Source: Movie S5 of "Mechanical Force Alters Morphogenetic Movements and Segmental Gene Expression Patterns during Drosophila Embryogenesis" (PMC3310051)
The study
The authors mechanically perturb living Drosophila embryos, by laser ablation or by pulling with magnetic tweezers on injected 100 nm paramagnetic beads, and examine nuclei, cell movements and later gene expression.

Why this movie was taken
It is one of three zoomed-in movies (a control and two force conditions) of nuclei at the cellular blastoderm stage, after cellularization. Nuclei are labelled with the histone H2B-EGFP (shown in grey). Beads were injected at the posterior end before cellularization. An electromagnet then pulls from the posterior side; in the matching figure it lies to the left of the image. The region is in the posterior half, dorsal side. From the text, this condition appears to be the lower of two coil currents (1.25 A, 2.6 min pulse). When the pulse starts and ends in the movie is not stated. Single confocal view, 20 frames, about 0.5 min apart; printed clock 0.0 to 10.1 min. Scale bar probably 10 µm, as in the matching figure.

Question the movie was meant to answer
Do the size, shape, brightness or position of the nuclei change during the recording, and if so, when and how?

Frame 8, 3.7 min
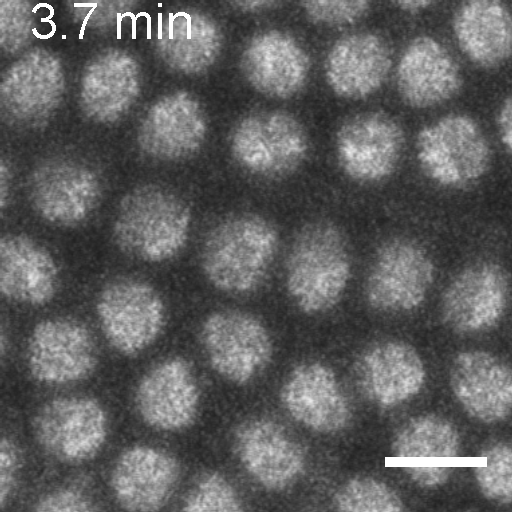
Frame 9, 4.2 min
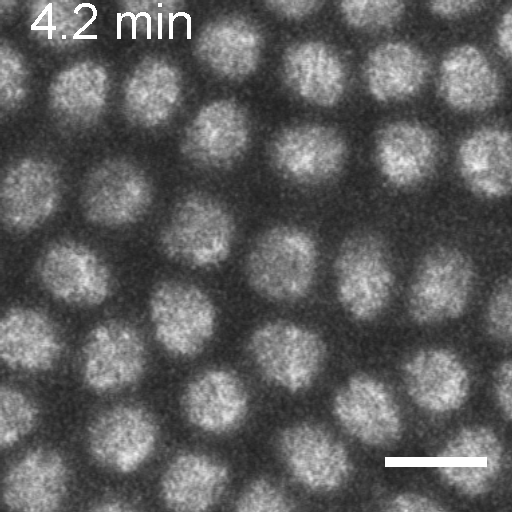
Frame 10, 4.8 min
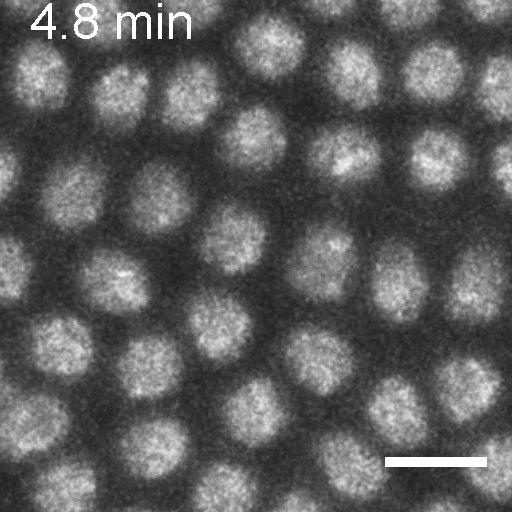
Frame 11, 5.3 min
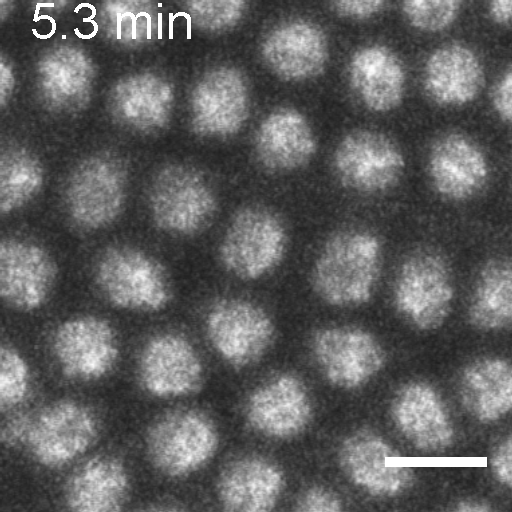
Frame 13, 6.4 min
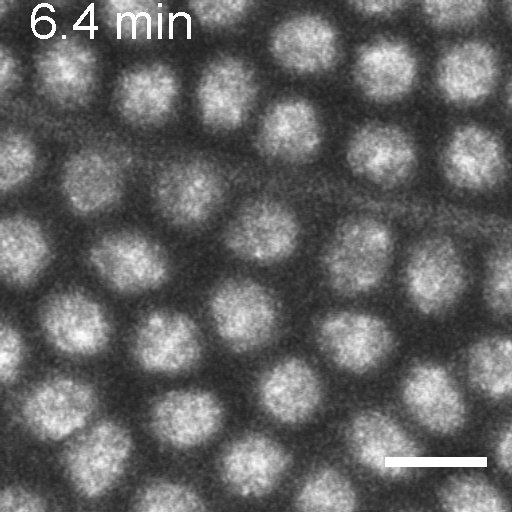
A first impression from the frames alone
Nuclei shrink together within about 1.5-2 min and re-expand more slowly, without mitosis. Seen: nuclear cross-section falls about 15-18% by 5.3 min, similarly along and across the motion, then returns to about 95% of the start by 8.5 min. Total H2B-EGFP per nucleus stays nearly constant during the loss and no condensed chromosomes form. The tissue loses only about 7% of its sheet area over the same period, so in-plane squeezing is not enough. Known: interphase cycle 14 nuclei are not expected to shrink and recover on this scale in minutes. Inference: a reversible, force-linked compaction, perhaps through water loss, a pressure change or cytoskeletal squeezing. The asymmetry (fast down, slow up) would suit a quick mechanical or osmotic insult followed by slow nuclear refilling. A narrower optical section remains the main rival.

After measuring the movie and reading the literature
Nuclei shrink and recover around a magnetic pull
In one fly embryo pulled by a magnet, the visible outlines of the nuclei shrink by about a fifth within roughly two minutes and largely recover over the next three to five, which is the result the source paper itself reports and plots.

The cross-sections of the nuclei do fall and recover in this embryo, but one optical plane cannot show that their volume does. Among nuclei followed through the fall, 7 of 7 are smaller between 3.2 and 5.3 min, to a mean of 0.80. Recovery is less uniform: 8 of 10 are larger by 8.5 min and 9 of 9 by 10.1 min, a mean gain of 16%. Whole-field medians give a minimum of 0.78 and a return to 0.90-0.93. The dip appears with every edge rule tried; the strictest rule shows almost no recovery. No nucleus condenses chromosomes or divides.

The stronger pulse shrinks 17 of 17 followed nuclei without recovery. The control has no dip and recovery but is not flat: 25 of 27 nuclei are smaller after 4.8 min by half-maximum, an effect almost absent with low thresholds. These comparisons support a link with the pulse, not a particular cause; no bead-free embryo with current on was found.

Focus is the main weakness. A band across the field leaves the section at 3.2 min, just before the dip, and returns as the nuclei enlarge. Histone signal per nucleus, nearly steady during the loss, rises 16-23% during recovery. Both suit a changing section. Against it as the whole story, the band is already gone while nuclei are still full size, and nuclei in the stronger-force movie remain small after the tissue has slid back near its starting place. I put the section change at about 40% as main cause.

Simple crowding is poorly supported. Here the sheet loses 7-11% along one axis and stays shortened while nuclei recover; in the stronger-force movie it expands slightly while nuclei shrink. Water loss, pressure and cytoskeletal squeezing remain untested.

The observation is not new. The paper states a reversible change of about 18% at 1.25 A, shows this movie in Fig. 3A and plots the curve in Fig. 3C, near 0.83 at 5.3 min and 0.95 from 8.5 min. It also reports brighter H2B on shrinkage and suggests cytoplasm-to-nucleus coupling. Figs. 2, 4, 5, S2 and S8 do not add a volume or focus test. Rapid nuclear volume loss with quick recovery under compression has been measured in human stem cells (PMC12527910). What remains is a caution about focus and a mismatch between nuclear and sheet area, in two embryos. I score the finding confirmed and already in the source paper.

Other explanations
1. Changed optical section (tissue tilt, roll or axial shift). For: band lost at frames 7-12 and its return parallels the area recovery, frames 13-17; signal rises in recovery; the tissue slides about 19 µm by frame 11. Against: band already gone at frames 7-8 while nuclei are full size (6 to 8 mean 1.004, 9 of 13 smaller); S4 nuclei stay small (14 of 14, 0.660) after the sheet returns close to its start in x, though about 28 px off in y. A z-stack is needed and does not exist. About 40% as main cause.
2. In-plane crowding. For: sheet area falls 7-11% here. Against: one axis only, no relaxation when nuclei recover; in S4 the sheet slightly expands (1.06-1.08) while nuclei shrink to 0.66-0.77. About 3% as sole cause.
3. Edge or brightness bias as chromatin brightens. For: half-maximum overstates shrinkage in the control (0.83 against 0.93-0.94 at 9.6 min) and in S4 (0.55 against 0.75 at a fixed grey level). Against: fixed-grey and low thresholds still give 0.80-0.81 in this movie. About 5% as sole cause.
4. Mitosis or normal development. Against: no chromosomes or division seen; rapid reversal; control change slow and one-way. Under 3%.
5. Coil heating, oxygen shortage or injury as the trigger instead of force on beads. Not tested: the Fig. 3A control is 'Without force', and no bead-free embryo with current on was found. Fig. S8 shows that beads injected anteriorly with a posterior magnet gave similarly disturbed engrailed stripes, which leaves bead-independent effects open (inference; nuclear size was not shown there). About 15% as upstream trigger, compatible with real shrinkage.

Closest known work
PMC3310051 (source, opened): same observation, same movie, plotted in Fig. 3C. Left over: only the sheet-area comparison and the focus warning.
PMC12527910 (opened, passages): human pluripotent cells under compression in basal medium show 'rapid volume loss followed by a quick recovery', interpreted as mechano-osmotic, with nuclear volume measured. Same kind of kinetics; differs in organism and in direct confinement.
PMC6509404 (opened, passages): electromagnet pulling a single bead in the Drosophila blastoderm; reads bead movement and apical deformation; nuclear size was not among the readouts in the passages read. Cites the source paper.
PMC5374399 (opened, passages): 3D nuclear volume in live Drosophila embryos; interphase growth is fast then slow and nuclear size falls with density; no force.
PMC9019521 (not opened, abstract opening only): compression forces alter nuclei.

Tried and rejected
Near-band versus far nuclei as a focus test: the line fit lost the band in frames 7-12 and 18-19, so the split is not used. The band was re-measured near the right edge; its peak position shows it was not found in frames 7-12, consistent with what is seen by eye. Chromatin texture rises only from about 0.061-0.070 to 0.076 at frame 8 and then declines: too small to separate compaction from focus. In S4 it peaks at 0.109 at frame 8 and then falls while the nuclei stay small, so texture does not follow area. Half-maximum and steepest-edge rules are biased by bright chromatin in the control. My earlier 'without exception' for recovery is withdrawn: 2 of 10 nuclei were not larger at frame 17. Some large single-nucleus ratios, such as 0.51 in frames 11 to 13, are likely segmentation errors (inference). Searches for oxygen-shortage and force precedents gave no closer fly embryo result.

